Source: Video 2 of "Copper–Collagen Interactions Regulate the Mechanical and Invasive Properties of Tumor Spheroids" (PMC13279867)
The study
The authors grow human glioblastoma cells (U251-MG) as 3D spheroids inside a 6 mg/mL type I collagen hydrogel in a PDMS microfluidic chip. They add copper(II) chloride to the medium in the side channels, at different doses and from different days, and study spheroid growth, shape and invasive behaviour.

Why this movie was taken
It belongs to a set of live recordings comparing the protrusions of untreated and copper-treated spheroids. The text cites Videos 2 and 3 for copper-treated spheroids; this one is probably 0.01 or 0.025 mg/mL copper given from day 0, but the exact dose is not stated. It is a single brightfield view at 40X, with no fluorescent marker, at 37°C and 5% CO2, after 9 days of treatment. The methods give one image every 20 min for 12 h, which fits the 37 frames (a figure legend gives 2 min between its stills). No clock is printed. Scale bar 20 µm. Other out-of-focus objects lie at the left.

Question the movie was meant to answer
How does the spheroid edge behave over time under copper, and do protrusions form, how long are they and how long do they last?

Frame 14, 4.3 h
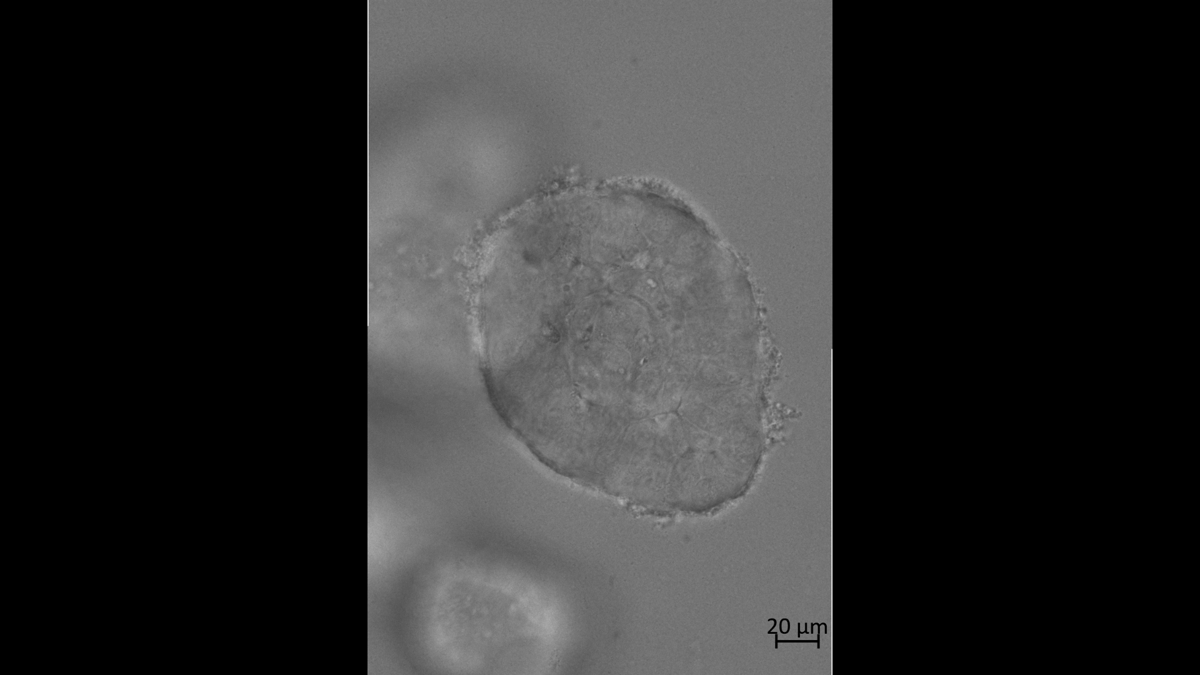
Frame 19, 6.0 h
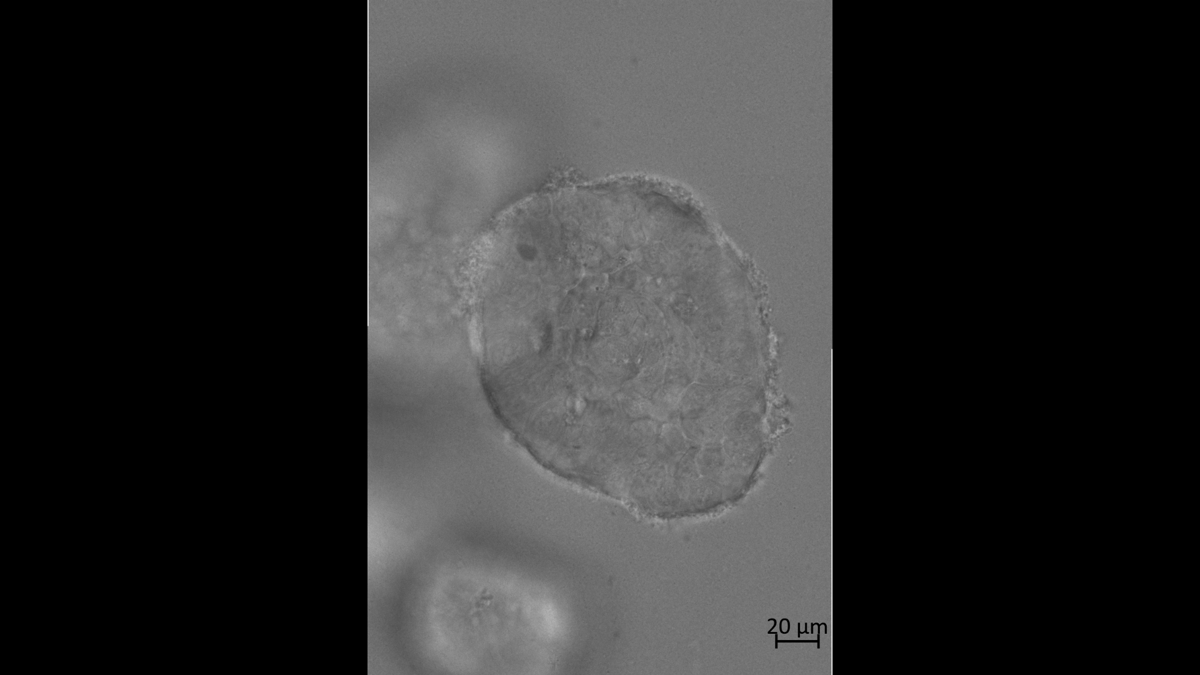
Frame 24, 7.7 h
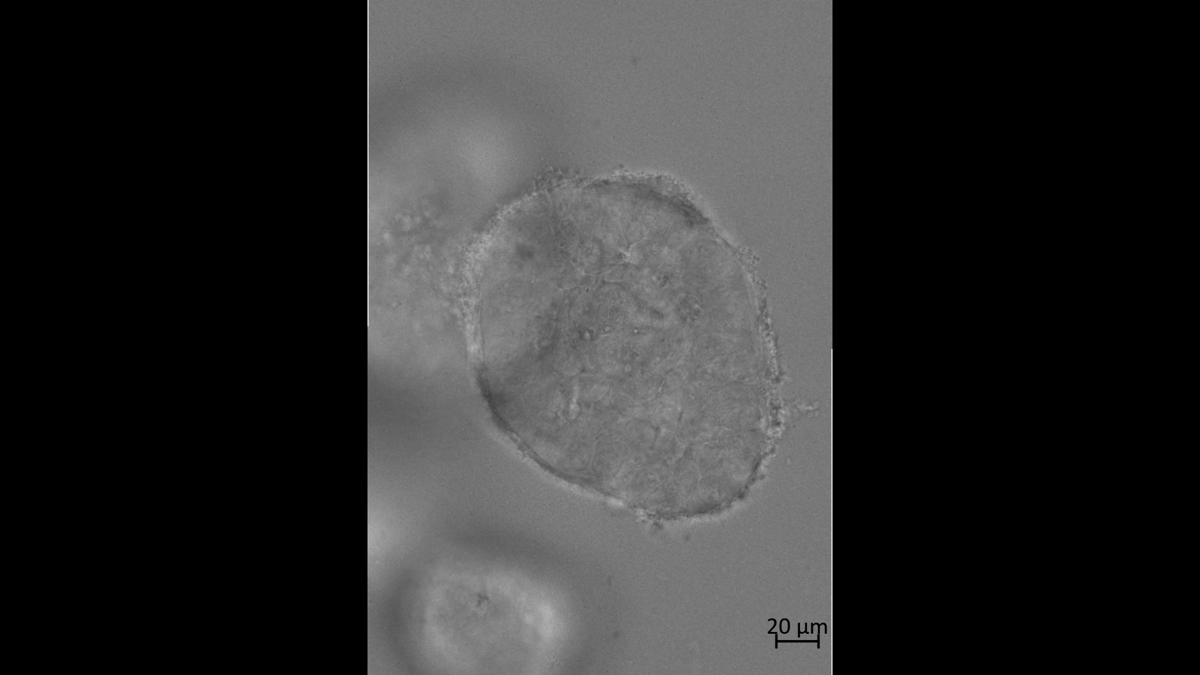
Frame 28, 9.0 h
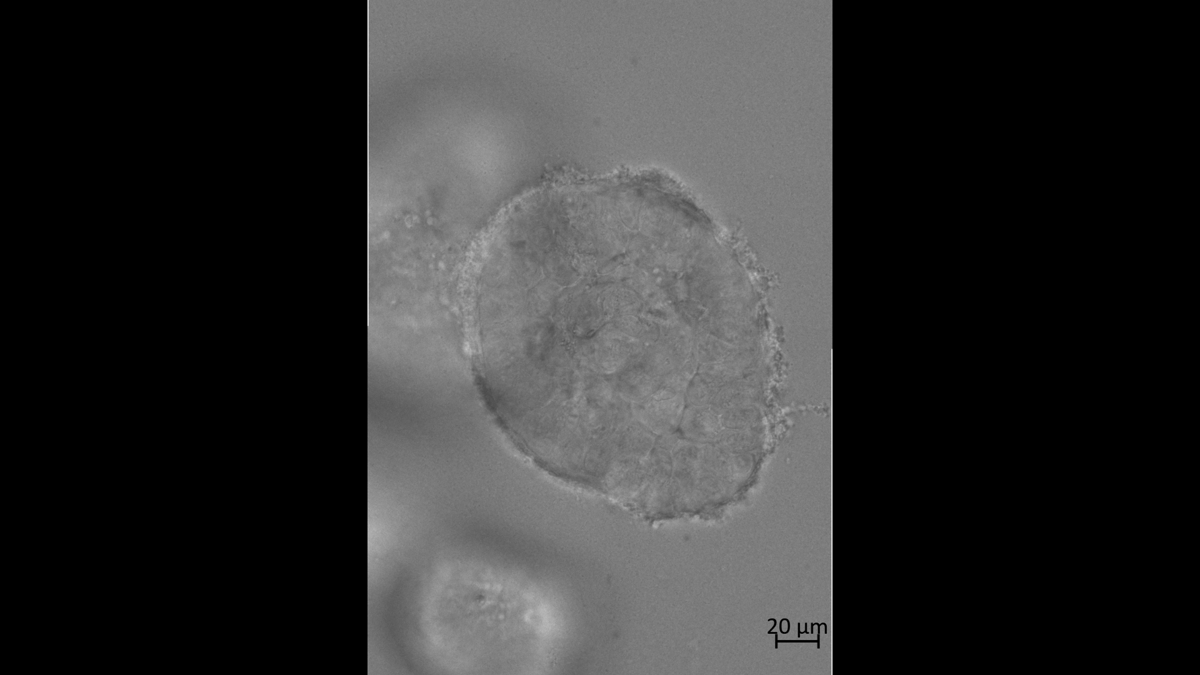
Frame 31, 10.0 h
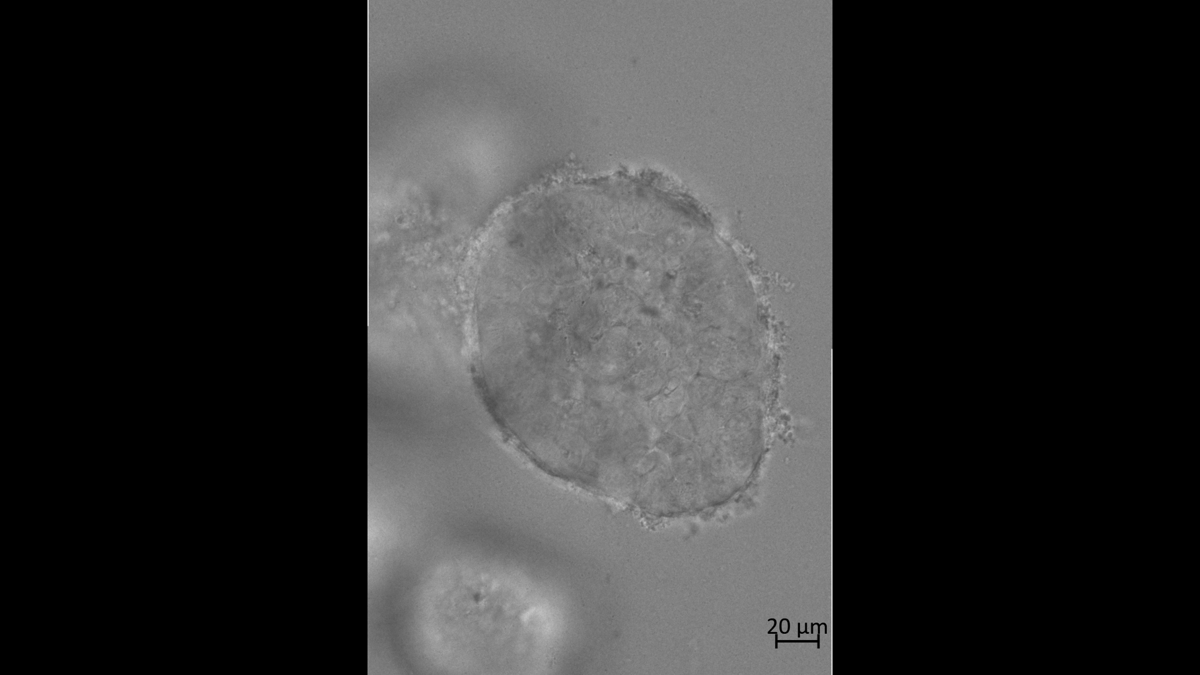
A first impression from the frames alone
Granular material fills the gap and ends as converging strands meeting a corner in the rim: possible bridge between spheroids. Seen: the gap is nearly featureless at first. Granules gather beside the rim from about 4-5 h, grow sharper and denser from 7 h, and at 11.3-12.0 h form a wedge whose lines, one dark and one bright, converge on a single point of the rim. The rim, rounded at the start, shows a corner there, with a straighter edge below it. The neighbour's upper outline stays blurred throughout, so wholesale focusing of the neighbour does not explain all of it. Inference: the two aggregates may be joining by processes, or pulling on collagen between them. A tilted bridge drifting into focus, or accumulating debris, would look similar. Short, transient probes elsewhere and a lasting, directed structure here would mean that proximity to another spheroid matters more than the general rim state.

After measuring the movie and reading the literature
Grainy fringes of two tumor balls meet
In one copper-treated brain-tumor spheroid, the grainy coat of an out-of-focus neighbour comes into view and visually meets the growing spheroid's own grainy edge over 12 hours, but the movie cannot show that the two are joined.

The first reader saw granules fill the space between a copper-treated glioblastoma spheroid and its blurred upper-left neighbour, ending in converging strands at a corner of the rim. Whether the two spheroids touch cannot be tested: there is one focal plane and no label. What follows concerns one gap, in one of five movies.

The gain in texture is real. With illumination divided out, fine detail rises 2.5-fold near the rim and 1.8-fold further out, while empty gel and the neighbour's upper part stay flat. But the space overlies the blurred neighbour, whose faint blobs are there at frame 1, and the left rim advances 5-6 µm, carrying its own granular coat into the measured region.

The strands are weaker. One dark line with a bright lower edge is visible in 2 of 37 frames, the last two. Directional order is 0.27 and then 0.09, against up to 0.23 earlier. The corner is present by 8-10 h, before the line, so pulling by that line does not explain it well.

The most economical explanation is that two granular coats come to overlap, through growth and a neighbour surface entering focus. The textured zone also grows at the top, top-right and right, away from any neighbour, although this measure includes body growth; left, lower-left and bottom sectors hardly change. The lower neighbour sharpens late, but only after losing detail, a net 20%. Focus alone is not enough: the last pattern hardly resembles the first. The right and top rims change as much, the bottom rim less. Contact, shed vesicles and taut collagen stay possible.

None of the four other movies shows such filling. The control in Video 1 has clear long processes between spheroids from the first frame, Video 5 has bodies already abutting, and Video 3 has a blurred neighbour without a wedge. Video 4 has no adjacent spheroid.

The paper already reports links between control spheroids and aggregates at 0.025 mg/mL from day 6; Fig 3a shows a touching cluster at 0.025 mg/mL. It does not mention this gap in what was read. By eye, Fig 3b's 0.025 mg/mL row is this movie's right rim rotated, so the gap was cropped out. Supplementary images could not be displayed.

A bridge is not established, and nothing here supports proximity mattering more than general rim state. A z-stack through the gap would settle contact.

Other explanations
1. True contact or a bridge by processes or blebs (about 20%). For: granules from both sides look continuous at frames 35-37; controls form such links (Video 1, source text). Against: no resolvable process; line in 2 of 37 frames; single focal plane; 0 of 4 other movies show it forming.
2. Shed vesicles or debris (about 10%). For: round clusters, some blobs stay put for hours (row 300, x about 443 and 393, frames 22-37); the source suggests apoptotic vesicles, but at 0.05 mg/mL from day 6. Against: the fine pattern in the gap changes between late frames about as fast as the right rim (0.55 vs 0.51; top 0.63, bottom 0.61). That test is weak, because empty gel itself gives 0.68, from fixed image noise or pattern.
3. Taut collagen pulling the corner (about 5%). For: line and corner coincide at the end. Against: the corner precedes the line by about 1.7-3.7 h; fibres are not resolved.
4. Pure display or illumination artefact (about 1%): normalised empty gel is flat.
Proximity as the cause of rim activity: not supported. It would need rims at measured distances in many spheroids; here there are 2 neighbours, and the sectors nearest the lower one hardly change (+2%, +5%), while neighbour-free top and top-right rims gain.

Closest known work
Nearest, opened: PMC13279867 (source): same cells and gel, interconnections between control spheroids and aggregates under copper. Left as new: only a 12-h view of one gap under probable day-0 copper, with contact unproven.
PMC13738475 (opened, abstract only available): fibroblast spheroids in collagen synchronise forces up to about 2 mm without contact; neighbour coupling through matrix, different cells, no such gap reported in the abstract.
PMC7968691 (opened, passages): model of tumour cluster formation versus collagen density, including 6 mg/mL; no copper, no bridge in the passages read.
Search abstracts only, not opened: PMC3972096 (breast cells and collagen arrangement), PMC8596109 (fusion of adjacent cartilage-forming spheroids), PMC10753850 and PMC6461924 (tumour-cell blebs and vesicle shedding).

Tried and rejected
Structure-tensor coherency as a test of strands: 0.27 in one frame, near an earlier 0.23; ordinary right and top rims reach 0.38 and 0.53 (the rim line itself); no support. Registration: scale bar fixed, but shifts of image content mix growth, turnover and stage motion; not used for drift. Angular outer-edge radius: saturated by scale bar and image border in several sectors. Sector textured areas: kept, but they mix growth, interior texture and coat. Fixed-object focus test by correlation: not decisive, since some live rims turn over as much and others do not. Fine-scale frame-to-frame correlation as a debris test: weak, empty gel gives 0.68. Brightest-ridge rim position: noisy above row 270. Refocusing could not be separated from growth of the neighbour without z-stacks.

